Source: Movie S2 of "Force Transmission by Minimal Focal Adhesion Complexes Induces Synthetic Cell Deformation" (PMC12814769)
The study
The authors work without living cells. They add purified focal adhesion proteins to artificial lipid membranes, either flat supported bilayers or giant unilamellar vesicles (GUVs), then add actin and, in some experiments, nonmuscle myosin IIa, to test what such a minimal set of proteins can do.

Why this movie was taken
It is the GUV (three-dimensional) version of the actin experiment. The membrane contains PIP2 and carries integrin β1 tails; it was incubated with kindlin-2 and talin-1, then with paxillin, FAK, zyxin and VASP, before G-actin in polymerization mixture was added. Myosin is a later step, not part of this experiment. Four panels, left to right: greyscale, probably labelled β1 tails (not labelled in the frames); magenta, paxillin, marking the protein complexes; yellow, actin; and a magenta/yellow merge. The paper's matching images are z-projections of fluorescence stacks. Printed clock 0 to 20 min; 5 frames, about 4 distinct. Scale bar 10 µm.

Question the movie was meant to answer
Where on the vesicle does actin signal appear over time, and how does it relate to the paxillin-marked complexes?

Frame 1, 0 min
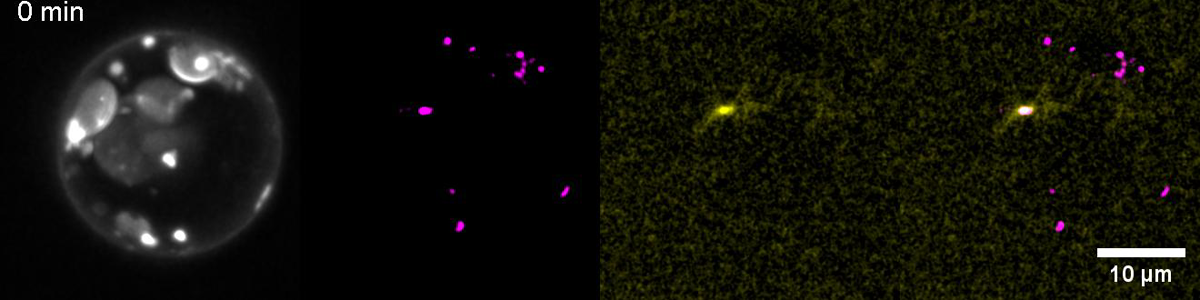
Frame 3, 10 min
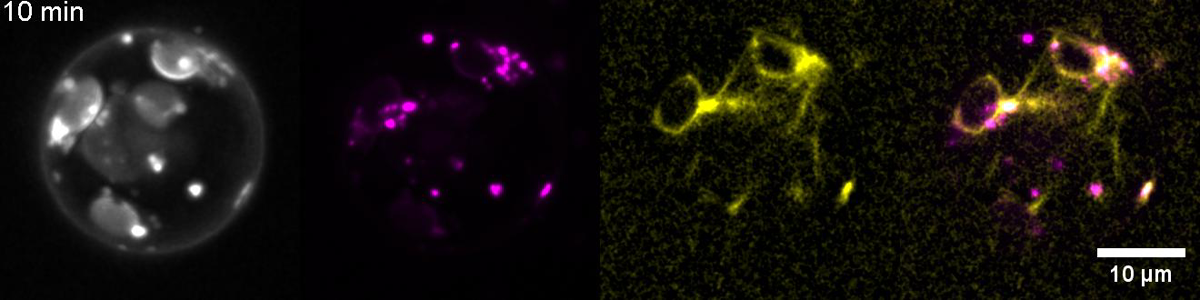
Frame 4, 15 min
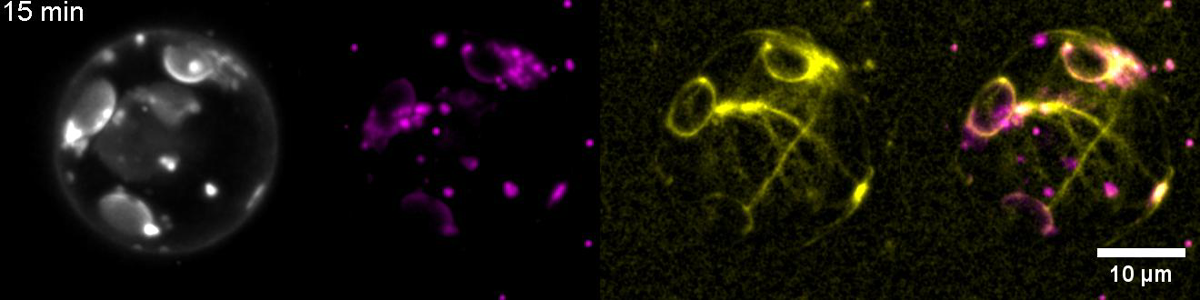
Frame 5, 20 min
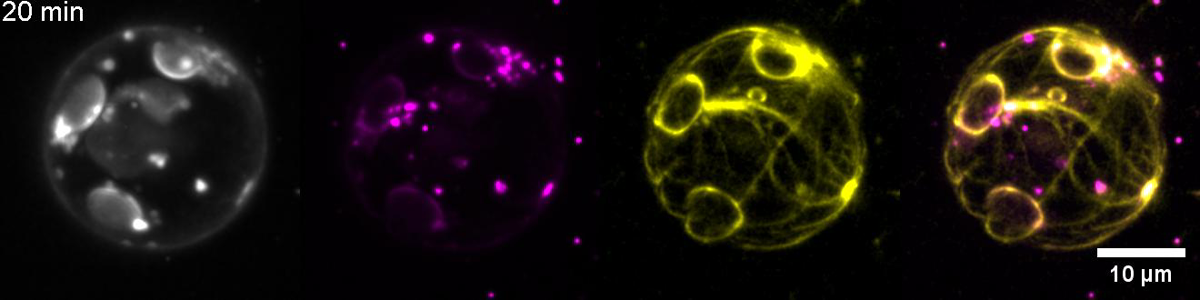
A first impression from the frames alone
The lower small vesicle appears to enlarge and round up before it gains its actin ring. In the probable β1-tail channel this body is a small, irregular, dim patch at 0 min, a larger smooth body at 10 min, and a clear oval or rounded vesicle about 6 µm across at 15-20 min. The upper two small vesicles barely change. A bright β1 spot stays at its edge, so it is probably the same object. The membrane may be remodelling through swelling, unfolding, fusion of fragments or growth of an invagination. This offers another reason for its late actin ring: the smooth accessible membrane may itself be new. Rotation or a shift in the projected depth range could give the same appearance.

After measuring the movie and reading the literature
Crumpled inner vesicle looks larger before actin ring
In one artificial vesicle, one small lobed pocket of labelled membrane looked about twice as large and smoothly oval ten minutes after filming began, before actin outlined it, but with a single earlier image and no depth data a tilt of the pocket cannot be ruled out and no cause was tested.

The decisive tests are missing: there is no z-stack, lipid dye or no-actin control, and only one true image before the change. The β1 panel at 5 min is the 0 min image repeated while the other channels advance. What follows concerns one of four measured bodies in one vesicle.

Near the lower rim, inside the large vesicle's outline, sits a small β1-labelled body with a bright spot at its edge. At 0 min it is lobed and small; by 10 min it is a smooth oval. Without the spot its projected area goes from 9.6 to 21.3 µm², then stays near 19-22 µm², and the step holds at background-relative thresholds. The large vesicle's radius is constant. The reader's difference is real; the gradual enlargement is not shown.

Controls are mixed. The upper-right body is stable, the upper-left varies, and the middle body shrinks by 18% over the same interval. The lower body's change is by far the largest, and gain cannot explain it, but the before-image differs elsewhere too.

Is it shape or view? The body moved inward from the rim. A local tilt near 12 degrees improves the match between images from r = 0.397 to 0.767, which supports the reader's own caveat. Yet that tilt leaves 60% too much bright area, the bodies do not share one rotation, and both radial and along-rim extents grew. Spot size and edge sharpness argue against simple defocus. A tilted, non-flat body remains possible. I put a real local shape change at 60%.

If real, the simplest cause is a slack pocket, reachable from outside, opening as the vesicle adjusts to exchanged solution. The actin mix contains 36 mM glucose, and hypertonic glucose alone makes rounded invaginations of similar size in protein-free vesicles (PMC10859933). This is inference; osmolality at this step is unreported. Fusion with a neighbouring faint piece is another possibility.

The order is seen: large smooth body at 10 min with a short actin streak, partial paxillin arc at 15, closed actin ring at 20 min. That fits the reader's idea that new smooth membrane came first, but the body waited 5-10 min without a ring, and sparse or late paxillin explains the delay as well.

The paper does not mention the event. Figure 3d shows β1 only at the start, and the supplementary controls do not address it. No other movie records this step. It is a modest, single case of a familiar kind of vesicle behaviour, plus a warning about the copied panel. The original z-stacks, with the same exchange repeated without actin, would decide it.

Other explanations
1. Tilt, movement or depth change of an unchanged three-dimensional body (~35%). For: body centroid moved from radius 90 to 83 px and spot from 98 to 90; a local rotation near 12 degrees raises the 10-to-0 min match from r = 0.397 to 0.767, and the optimum lies inside a widened search; the middle body also changes (no-rotation r 0.544, best 0.804) and shrinks; another bright β1 spot moved from (11,92) to (44,48) px; projected widefield data. Against: best rotations differ between bodies (lower 12,-4,-4; middle -4,12,-12; upper right 0, r = 0.954), so no common rotation; predicted bright area is 60% too large; foreshortening predicts ~1.14-fold radially only, against 1.5-fold radially and 1.3-1.7-fold along the rim; paxillin marks elsewhere stay within ~3 px; spot size and edge sharpness do not suggest simple defocus. The sphere-patch model does not cover a non-flat body.
2. Fusion or arrival of another membrane piece (~12%). For: summed brightness 46.9k to 119.6k; a faint disc beside the body at 0 min is gone at 10 min and a bud is on top. Against: no intermediate frame; projections do not conserve label.
3. Actin or adhesion proteins drive opening (~6%). Against: already large at 10 min with only a short actin streak. 
4. Display scaling or threshold alone (~3%). Against: consistent at all thresholds; outline differs.
5. Other (~4%).

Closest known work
Nearest, opened: PMC10859933. Hypertonic glucose on sucrose-filled GUVs makes taut spherical invaginations, mean radius ~2 µm, with no proteins. Same: micrometre-sized rounded pockets inside a GUV, plausible sugar-driven reorganization. Different: many new buds under a known osmotic step. What is left as new: one pre-existing lobed pocket apparently opening ahead of an actin ring on an adhesion-protein-coated GUV, n = 1, cause unknown.
Opened: PMC11214096. Deflation stores area in inward nanotubes that become double-membrane sheets at condensate interfaces. Different: PEG/dextran inside, tubes to sheets.
Not opened, abstracts only: PMC6081385 (electroformed charged GUVs show inward tubes on deflation), PMC11187966 and PMC9965763 (condensate engulfment and remodelling), PMC5915599 (encapsulated actin bends membranes, opposite geometry). A check found no other such focal-adhesion GUV study.

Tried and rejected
- 5 min as an unchanged state: rejected, β1 panel copied.
- Gradual area growth to 15-20 min: rejected, plateau from 10 min, though along-rim length rises further.
- Global gain, magnification or whole-vesicle swelling: rejected.
- Claim that all control bodies are stable: rejected on re-measurement; 1 of 3 is stable, the middle one shrinks 18% from 0 to 10 min, the upper left varies.
- Simple defocus: disfavoured, not excluded.
- Rotation: widened search finds an interior optimum of ~12 degrees, r = 0.767; partial support, but overpredicts area.
- β1 conservation: not usable, saturated and display-scaled projections.
- S3 area control: confounded by brightness.
- Tracking the body with the 0 min paxillin spot at (-9,83): ambiguous, may be the mobile spot.

